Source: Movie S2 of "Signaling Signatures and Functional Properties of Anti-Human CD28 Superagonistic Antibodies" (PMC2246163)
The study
The authors stimulate T cells freshly purified from the blood of healthy human volunteers with antibodies against CD3, conventional antibodies against CD28, or CD28 superagonists (ANC28.1, TGN1412), and compare calcium signals, signalling pathways and cytokine production.

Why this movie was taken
It is one of two live video microscopy recordings made to check, in individual cells, calcium measurements obtained by flow cytometry. The T cells are loaded with the calcium-sensitive dye Fura2. The display is false-coloured; no colour key is given, but black/blue is presumably low signal and green, yellow and red increasingly high. Single panel; printed clock from 0.0 to 99.5 min over 205 frames, about 0.5 min apart. Scale bar 20 µm. The movie has no descriptive caption: the stimulus is probably the superagonist ANC28.1, but CD3 antibody or a control is not excluded, and the time of antibody addition is not stated. The small dark spots are not identified.

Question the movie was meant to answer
How does the calcium signal of individual T cells behave over the recording?

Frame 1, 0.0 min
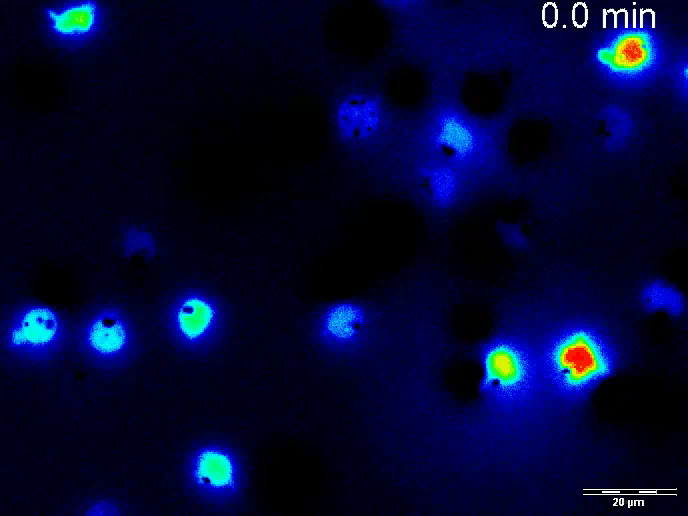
These are resting-size human T cells, about 7-8 µm across, freshly taken from blood and loaded with Fura2, which binds free cytosolic calcium. T cells normally keep that calcium near 100 nM by pumping it out of the cell and into the ER. When the T-cell receptor is engaged, Lck and ZAP-70 activate PLCγ1, whose product IP3 empties the ER. STIM1 then senses the empty store and opens Orai1 channels in the plasma membrane, and the lasting calcium entry drives NFAT into the nucleus. Conventional CD28 antibodies mostly add costimulation to this, whereas superagonists can activate T cells without deliberate receptor ligation. The recording asks how each cell's calcium behaves, which a population average hides.

The population is already uneven at time zero: two cells give a very high signal, several are intermediate, and others barely rise above background. Between them lie about a dozen patches darker than background, many of them cell-sized and a few larger and blurred. They might be cells with very low calcium, but nothing shows this yet. Some bright cells may already be signalling, but because the time of antibody addition is unknown, this cannot be called a response. Uneven dye loading could also contribute if the display is not a true ratio. Several cells, including one of the brightest, extend a short protrusion, suggesting polarisation or crawling, while others are round. The small dark spots exclude the signal and could be vesicles or attached particles.

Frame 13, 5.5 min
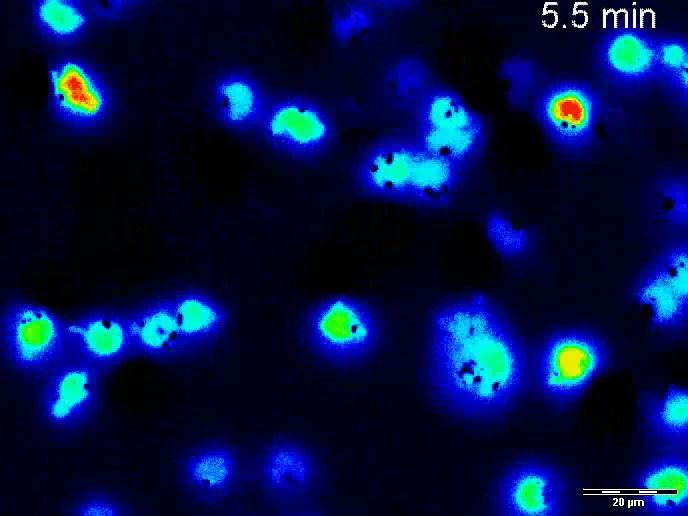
The T cells are being recruited into signalling: over these 5.5 min the cells or touching groups clearly above background rise from about 14 to about 22, each with its own brief calcium pulses rather than one shared rise to a plateau. One cell near the lower edge climbs to a very high signal by 2.0 min, then falls below its starting level by 5.0. The bright cell at lower right drops within the first minute, is back at the top of the scale at 3.0, falls, and is high again at 5.5. Such reversals in cells that stay put make uneven dye loading, raised earlier, an insufficient explanation. Probably, bursts of ER release and Orai1 entry alternate with clearance by the SERCA and PMCA pumps.

The central cell elongates as its signal peaks around 3.5 min, then rounds up while still raised, so shape and calcium are only loosely linked.

At least two of the newly visible cells were probably there before. One above centre becomes very high within half a minute at 3.5, and one at upper left at 5.5, each where a patch darker than background lay. These look like quiet cells switching on in place, though others may have settled or crawled in. Whether antibody triggers them or they fire spontaneously is not shown.

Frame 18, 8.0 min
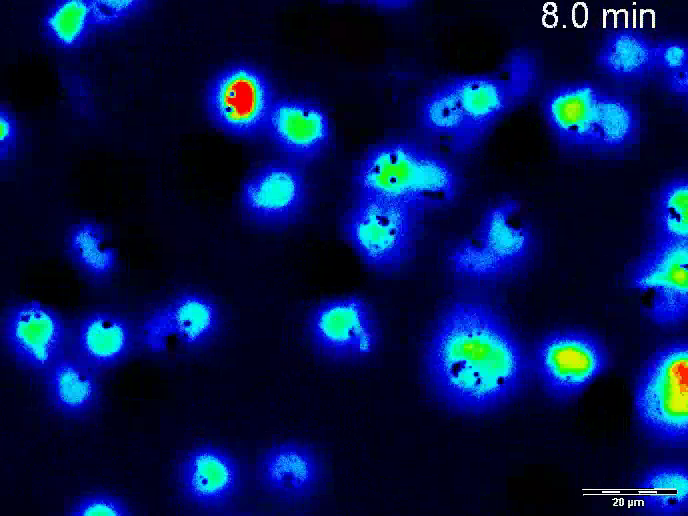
The T cells are firing calcium spikes repeatedly, so this looks like oscillation rather than one early transient. The central cell peaks at 6.0 min, falls by 6.5 and rises again, less strongly, at 7.5; a cell above it does much the same, while its left neighbour peaks at 6.5 and 8.0. Intervals of about 1.5 min resemble oscillations described in other T cell work, but half-minute sampling could hide faster ones. Probably, store release and Orai1 entry lift calcium until channel inhibition and the pumps bring it down.

Some peaks coincide, yet other cells fall at the same moment, which argues against a flickering lamp or a shared trigger. Even two touching cells diverge: both rise at 6.5, then only one stays high at 7.0, so contact does not lock their calcium together.

The very bright cell at upper left drops steeply within half a minute and fades almost to background, through calcium clearance, detachment or dye loss. None of this identifies the stimulus.

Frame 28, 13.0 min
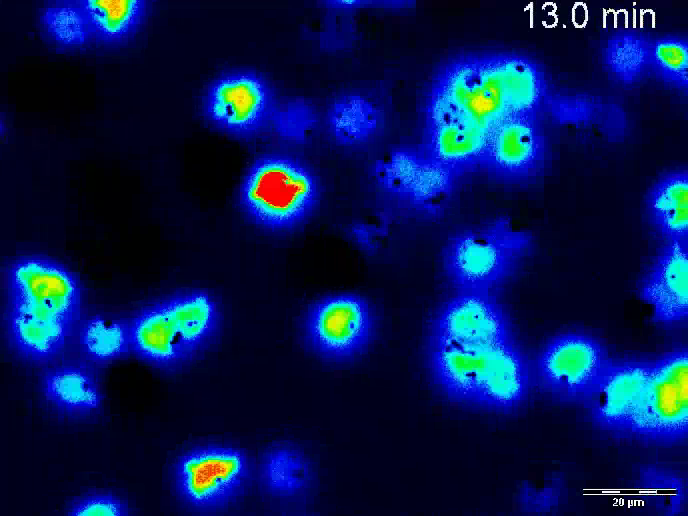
The T cells keep generating calcium transients, and troughs no longer look like the end of signalling. The very high cell at upper left fades to a low signal by 9.5 min, wavers at a moderate level, then climbs back to a strong peak at 12.0. The cell below it also dims at 9.5, is very high by 11.5-12.0, dips to moderate at 12.5 and returns to the top of the scale at 13.0. A cell near the lower edge goes from barely visible at 12.0 to high at 13.0, while its neighbour stays low. In these cells, at least, permanent dye loss cannot explain the fading; refilled ER stores and renewed Orai1 entry probably can.

The upper-left cell's two strong peaks are 4 min apart with only weak rises between, so rhythms range more widely than 1.5 min and peak heights vary.

Cells also gather into a larger group at upper right. Two touching members are both very high at 9.0, but differ by 10.5, so any coupling is brief. LFA-1 adhesion might hold the group together, but chance encounters between crawling cells would look similar.

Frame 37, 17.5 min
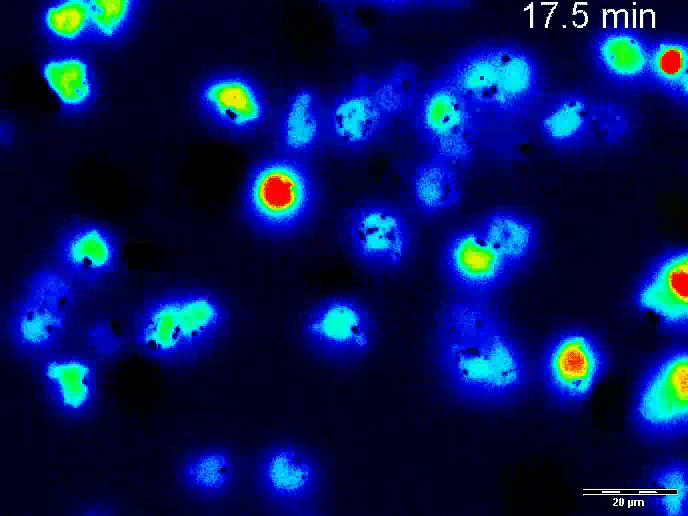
The T cells now show two kinds of calcium behaviour side by side. Most keep pulsing: a small cell at lower left surges by 14.5 min and is dim again at 15.5, while a cell at lower right falls until 15.5, then climbs over about 2 min to a high signal at 17.5. But the cell below the upper-left oscillator stays at the top of the scale from 13.0 on and becomes rounder; a cell near the upper right corner climbs over 2 min to the top at 14.0 and stays there. In other T cell work, sustained Orai1 entry maintains NFAT in the nucleus, and high calcium stops crawling and rounds cells. That may apply here, but a damaged, calcium-overloaded cell could look similar, and the saturated display could hide oscillations.

The upper-right group thins out as members fade or separate, which favours transient encounters over firm LFA-1 adhesion. A touching pair below it stays together, yet only one cell is strongly raised at 17.5.

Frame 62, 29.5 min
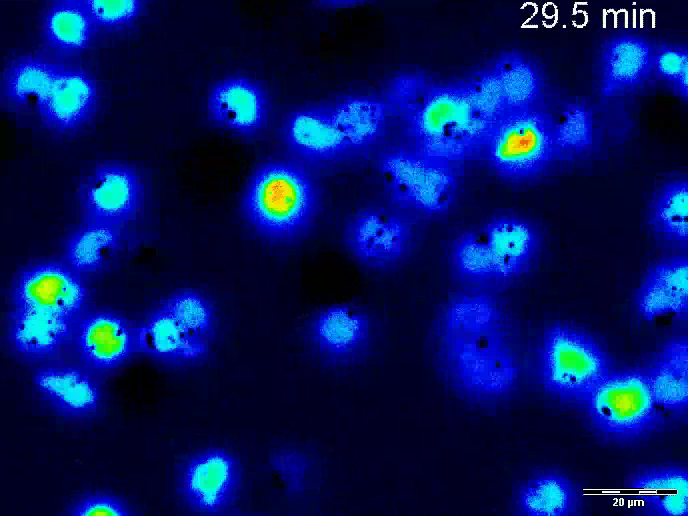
The T cells are still signalling asynchronously after half an hour, and the two sustained highs part ways. The round cell below the upper-left oscillator stays at the top of the scale until 24.5 min, falls to a moderately high signal by 26.5-27.0, returns to the top at 28.0-29.0 and is dropping again at 29.5. This recovery weakens irreversible calcium overload as an explanation; Orai1 entry has probably declined and resumed. The cell near the upper right corner stays at the top until 21.5, then fades steadily without any new rise and looks unusually small and round, so dying or leaking dye remains possible.

A speckled cell near the centre spikes at 22.0, drops, then rises within a minute by 23.5 to a signal it holds for about 2 min, peaking at 25.5; after lower, uneven values it is low by 29.5. This plateau is longer than the early spikes.

The touching pair at right trades places: the left cell is higher at 17.5, the right at 23.5, the left at 27.5 and the right again at 29.5. Each cell therefore seems to run its own store-release and entry cycle despite contact. The right member sinks below background from 25.5 to 27.0 and returns, so some dark patches may be quiet cells.

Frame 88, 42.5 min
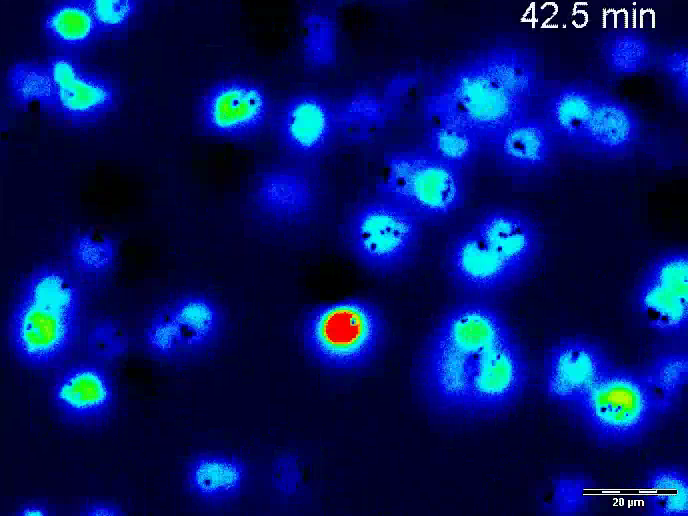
The T cells go on oscillating past 40 min, and even the quietest can still mount a full calcium rise. The lone cell below centre sinks until it is darker than background from 37.0 to 39.5 min, then is high at 40.5 and at the top of the scale, round, at 42.5. That is direct evidence that at least one dark patch is a quiet cell rather than empty space. Its low phase probably let the ER refill before renewed release and Orai1 entry.

The long-raised round cell does the opposite: it elongates at 31.5 as its signal falls, then declines to a faint level by 37.0 and stays there. Shape recovering as calcium drops fits the stop-signal idea, but the later fading could also be dye loss.

The speckled central cell peaks at 31.0, 33.5 and, after several low minutes, 40.5, so its earlier long rise was not a single event. The touching pair rises together at 31.5 but differs sharply at 36.0, again without lasting coupling. Few cells are very high at 42.5, with no common plateau.

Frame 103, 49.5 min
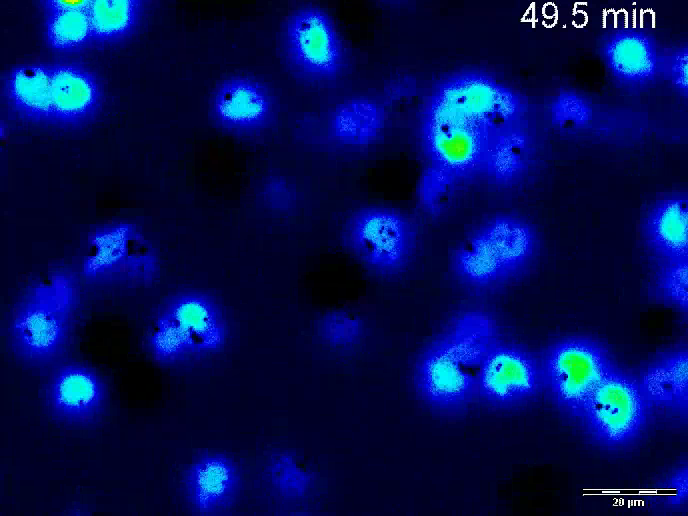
The T cells keep oscillating out of step, and single spikes still collapse within a minute or two. The round cell below centre loses most of its very high signal by 44.0 min, then sinks more slowly to a faint level by 47.5. Probably, its Orai1 entry closed and SERCA and PMCA pumps cleared the cytosol quickly at first.

The speckled central cell jumps at 44.0 to a peak at 45.0, is low by 46.0-46.5, then surges at 48.0 to the top of the scale at 48.5, falling to less than half that level on the display by 49.0. Peaks at 40.5, 45.0 and 48.5 are unevenly spaced and grow in height, so refilling alone need not set the timing.

High calcium does not reliably round these cells, so my earlier stop-signal reading needs weakening: the speckled cell has a pointed edge at its 45.0 peak, and an upper-left cell is angular at its 47.5 maximum.

That cell's neighbour is raised at 46.5, dim at 47.5-48.0 and raised again by 49.0, and the touching pair at right again trades places, so contact still does not impose a shared rhythm.

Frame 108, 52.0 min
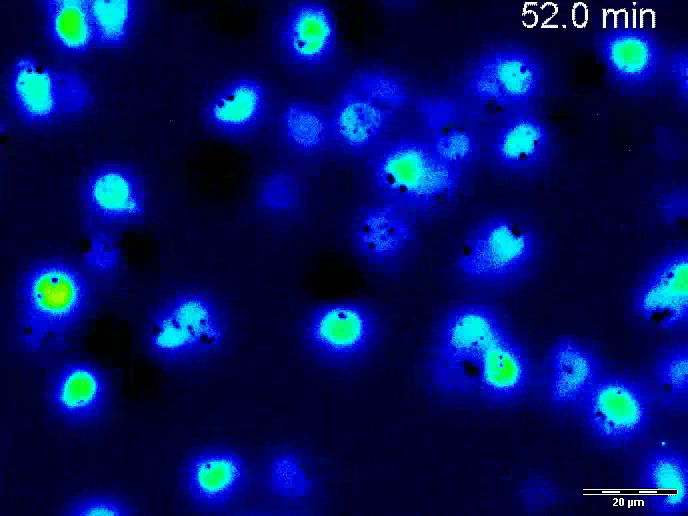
The T cells remain asynchronous past 50 min, and individual cells appear to have different rhythms. The cell below centre leaves its long quiet phase, climbing over about 1.5 min to a high signal at 52.0, nearly 10 min after its last peak. By contrast, a small cell by the dispersing upper-right group rises at 50.0, dips and peaks strongly at 51.5. Probably, store refilling and receptor input vary enough to set different intervals between Orai1 entry phases.

The pair at lower right peaks together at 50.5, then one cell drops to a dim level within a minute while the other stays raised. A touching pair above centre swaps its brighter member between 51.5 and 52.0; a passed signal cannot be excluded, but independent cycles suffice.

The top cell narrows at 50.0 as its signal falls, then is rounder when high again at 52.0. Calcium may therefore restrain elongation in some cells, though not all. The speckled cell's spots persist while it nears background, so they probably belong to or adhere to it.

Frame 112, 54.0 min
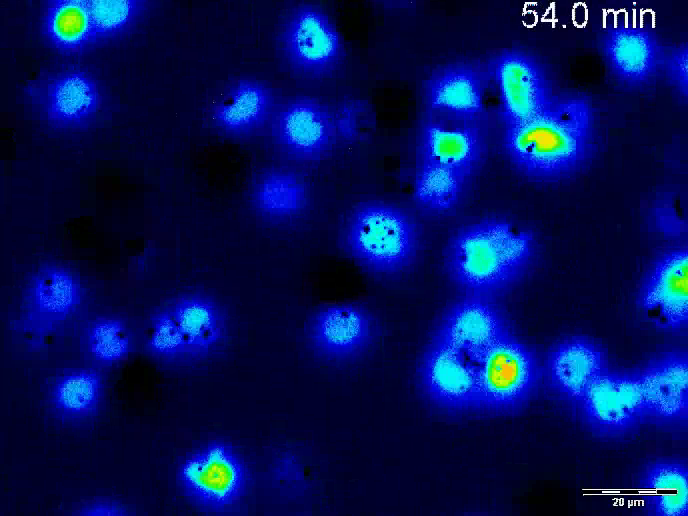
The T cells still fire independently, and some calcium cycles are fast enough to strain half-minute sampling. The lower-right cell of the touching trio is very high at 53.0 min, falls sharply at 53.5 and is as high again at 54.0. Such a brief dip probably reflects Orai1 entry pausing and resuming, or renewed store release, rather than full recovery.

The speckled cell stays low until 53.0, then rises within half a minute to a moderate signal that holds to 54.0. It had been low for about 4 min after its last surge, so quiet periods this long need not exhaust it.

At upper right, one cell fades from high as its neighbour climbs near the top of the scale; the pair below also exchanges dominance, but is jointly raised at 53.5. Handover cannot be excluded, though offset independent cycles suffice.

The lower-edge cell is pointed at its 54.0 peak, further evidence that high calcium does not always round these cells.

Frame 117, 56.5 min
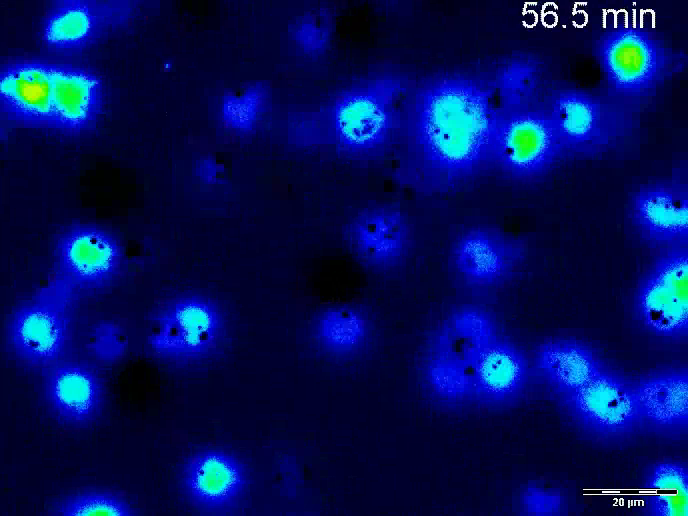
The T cells still run independent calcium cycles, and rises can be as gradual as decays. In a row of three cells above centre, the left peaks at 54.5 min, the middle at 55.0 and the right at 56.0. The middle cell climbs over about 1.5 min and takes about as long to sink, as expected if Orai1 entry builds up before the pumps overtake it. The sequence resembles a relay, but with so many unsynchronised cells it could be chance.

The touching trio also differs: one member declines steadily from its 54.0-54.5 high, one spikes only at 55.0, and the third recovers at 55.5-56.0.

The speckled cell peaks at 55.0 and is near background by 56.5, more than 6 min after its last strong peak, so its intervals are irregular.

At upper left, one cell climbs from 55.5 while the neighbour beside it, active until about 54, lies darker than background. That neighbour fires only at 56.5, so its calcium did not start the first cell's rise, although the reverse is possible.

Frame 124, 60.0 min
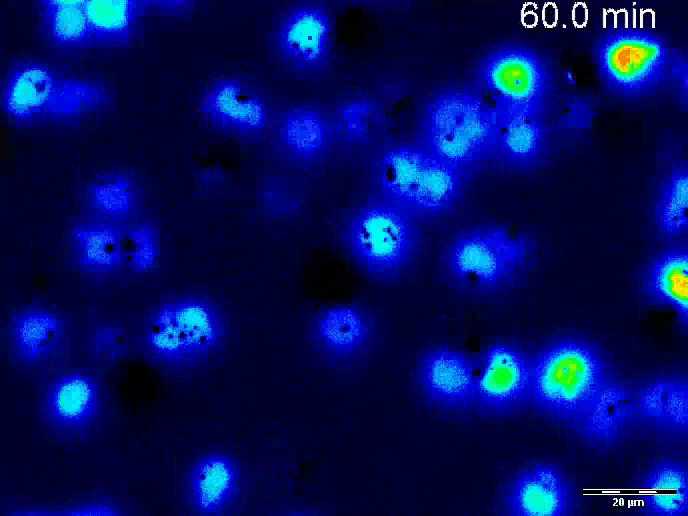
The T cells are still cycling independently at one hour, and some reach the top of the scale, but fewer are high at once: about six or seven cells or touching groups are in the upper half of the scale over the past 10 min, against about thirteen at 10-20 min. Receptor signalling or store filling may be adapting; dye leakage could contribute. The upper-right corner cell falls from high within half a minute, stays low until 59.0 min, then climbs to a stronger, pointed peak at 60.0.

A pair above the speckled cell shows how deep the troughs go. The left member is nearly invisible at 57.0, high at 57.5, almost invisible again at 58.5-59.0 and high at 59.5. Its dark spots stay in place throughout, marking a quiet cell rather than an arriving one. Its partner rises separately before both peak at 59.5.

Rise and decay also vary: an upper-left cell builds to a 59.0 peak over about 2 min, then loses most of it within one. Gradual Orai1 recruitment or merged small pulses could explain this. The speckled cell rises only weakly, over 3 min, and is still raised at 60.0.

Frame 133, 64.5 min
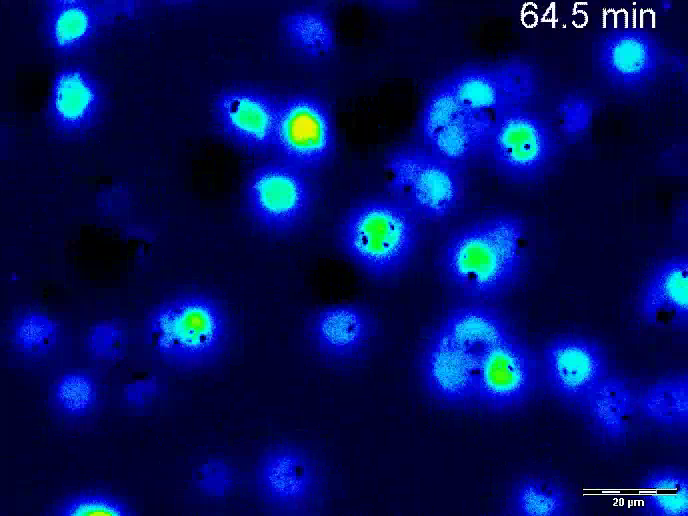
The T cells keep cycling independently past an hour, and one almost silent cell mounts a near-complete transient. This cell, left of the speckled one, is barely visible at 60.0 min, climbs to the top of the scale by 62.0, stays there to 63.0 and is only moderately raised at 64.5. It is teardrop-shaped at its peak and rounds up as the signal falls, which again weakens the stop-signal idea. Probably, store release followed by growing Orai1 entry drives the rise, until the pumps catch up. It is the cell that held the long high around 13-29 min, so its long fading was not permanent dye loss.

Three cells just above it also fire: the right one is high at 62.5, the left peaks near 63.5 and the middle is still high at 64.5. A local secreted signal could cluster them, but chance overlap suffices because others nearby fade.

The speckled cell is raised at 60.0, low at 60.5-61.0, raised at 61.5, low at 62.5-63.0 and stronger at 64.5. Intervals this short beside earlier ones of several minutes show that its timing is irregular.

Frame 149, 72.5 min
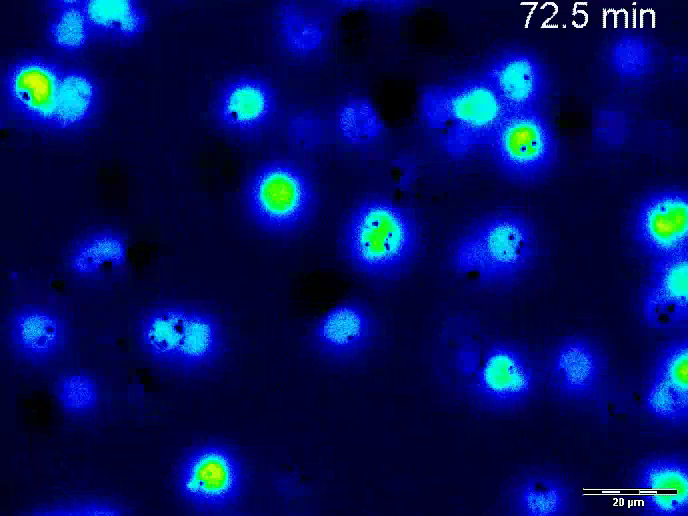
The T cells keep cycling independently past 72 min, and several "arrivals" are better explained as quiet cells switching on. At upper left, the left member of the pair, active earlier, lies darker than background from 65.0 to 72.0 min and is a very high cell by 72.5. At upper right, a cell fades until only its two dark spots remain at 66.0, returns by 66.5, spikes near the top of the scale at 69.0 and peaks again at 71.5. Probably, cytosolic calcium is cleared between phases of store release and Orai1 entry.

One trio member reaches the top of the scale at 66.0 and is much lower at 67.0, just as its left neighbour peaks. A handover is possible, but the pair above alternates between 64.5 and 66.0 and then dims together at 71.0, so contact imposes no fixed order.

The isolated cell above centre is elongated when moderately raised at 68.5, then rounds as calcium climbs, consistent with a stop signal in this cell.

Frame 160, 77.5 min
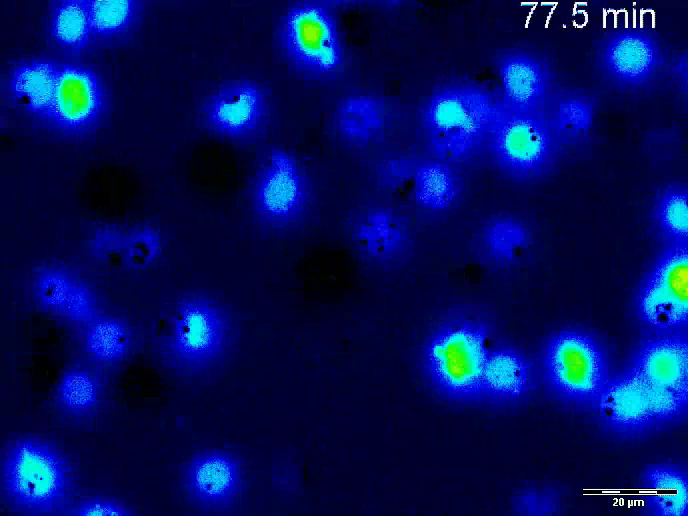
The T cells keep cycling independently past 77 min, and the patches darker than background look even more like quiet, dye-loaded cells. Two such patches at left, one above and one below the spindle-shaped cell, light up as spotted cells at 73.5 min and are dark again by 76.5. Raw fluorescence should not fall below cell-free background, so the display is probably a ratio or a subtraction, with these cells resting at low calcium.

The upper-left pair repeats an order: the left cell peaks at 72.5 and 76.5, the right at 73.5-74.0 and 77.5. Contact-linked signalling is possible, but two rounds could be two similar cycles running offset.

The spindle-shaped cell is high at 73.5 and near background by 75.0. A cell above centre, left of the midline, is elongated at its 75.0 maximum and collapses between 75.5 and 76.5. High calcium therefore does not reliably round these cells. The speckled cell instead keeps a raised signal from 72.5 with a second peak at 74.5, then declines unevenly to a low level by 77.5, perhaps because its Orai1 entry fades gradually.

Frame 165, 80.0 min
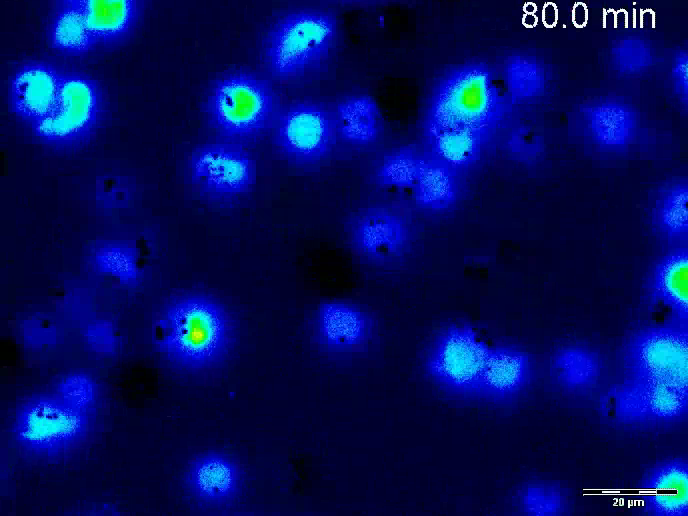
The T cells keep cycling independently at 80 min, and the below-background patches again prove to be quiet cells. One of these, left of the midline in the upper half, becomes a raised, spotted cell in place by 78.0 min. It stays raised to 79.0 while stretching from round to elongated, nearly vanishes at 79.5 and partly recovers at 80.0. Its stretching precedes the calcium drop, so high calcium did not hold this cell round. Probably, Orai1 entry stopped abruptly and the pumps cleared the cytosol.

Below it, a dim cell rises to a very high peak within a minute, by 78.5, then declines over about 1.5 min, while its spotted neighbour in contact never fires comparably. The notched cell above peaks at 78.5 and 80.0, so intervals near 1.5 min still occur this late.

In the upper-left pair, the left cell peaks again at 79.0, but the right shows no clear new peak by 80.0, which weakens the repeated order noted earlier.

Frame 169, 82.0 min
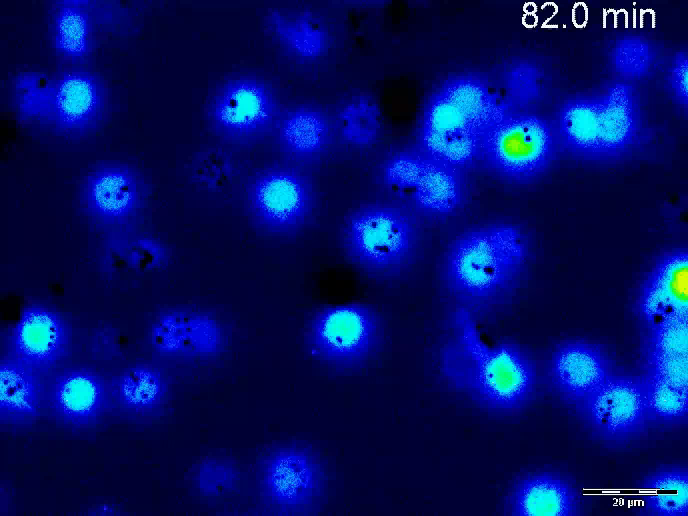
The T cells are still producing full-strength calcium spikes past 80 min, and transients of very different length occur side by side. The lower-left cell goes from moderate to the top of the scale between 80.0 and 81.0 min, then loses most of that signal by 82.0. The cell below centre climbs more gently, stays high from 81.0 to 81.5 and is only slightly lower at 82.0. Short spikes may be mostly ER release, while longer ones probably add Orai1 entry: in Jurkat T cells, removing external calcium makes oscillations smaller, shorter and faster to peak (PMC10641176). Without that test here, this stays a guess.

In a touching pair at left, the right cell falls from very high, and its spotted neighbour rises only at 81.5 before sinking by 82.0, so some spikes are barely sampled. Below them, a patch darker than background becomes a moderately raised spotted cell within half a minute.

The upper-left pair alternates again, the left cell peaking at 80.5 and the right rising at 82.0, but the timing is too irregular to establish coupling.

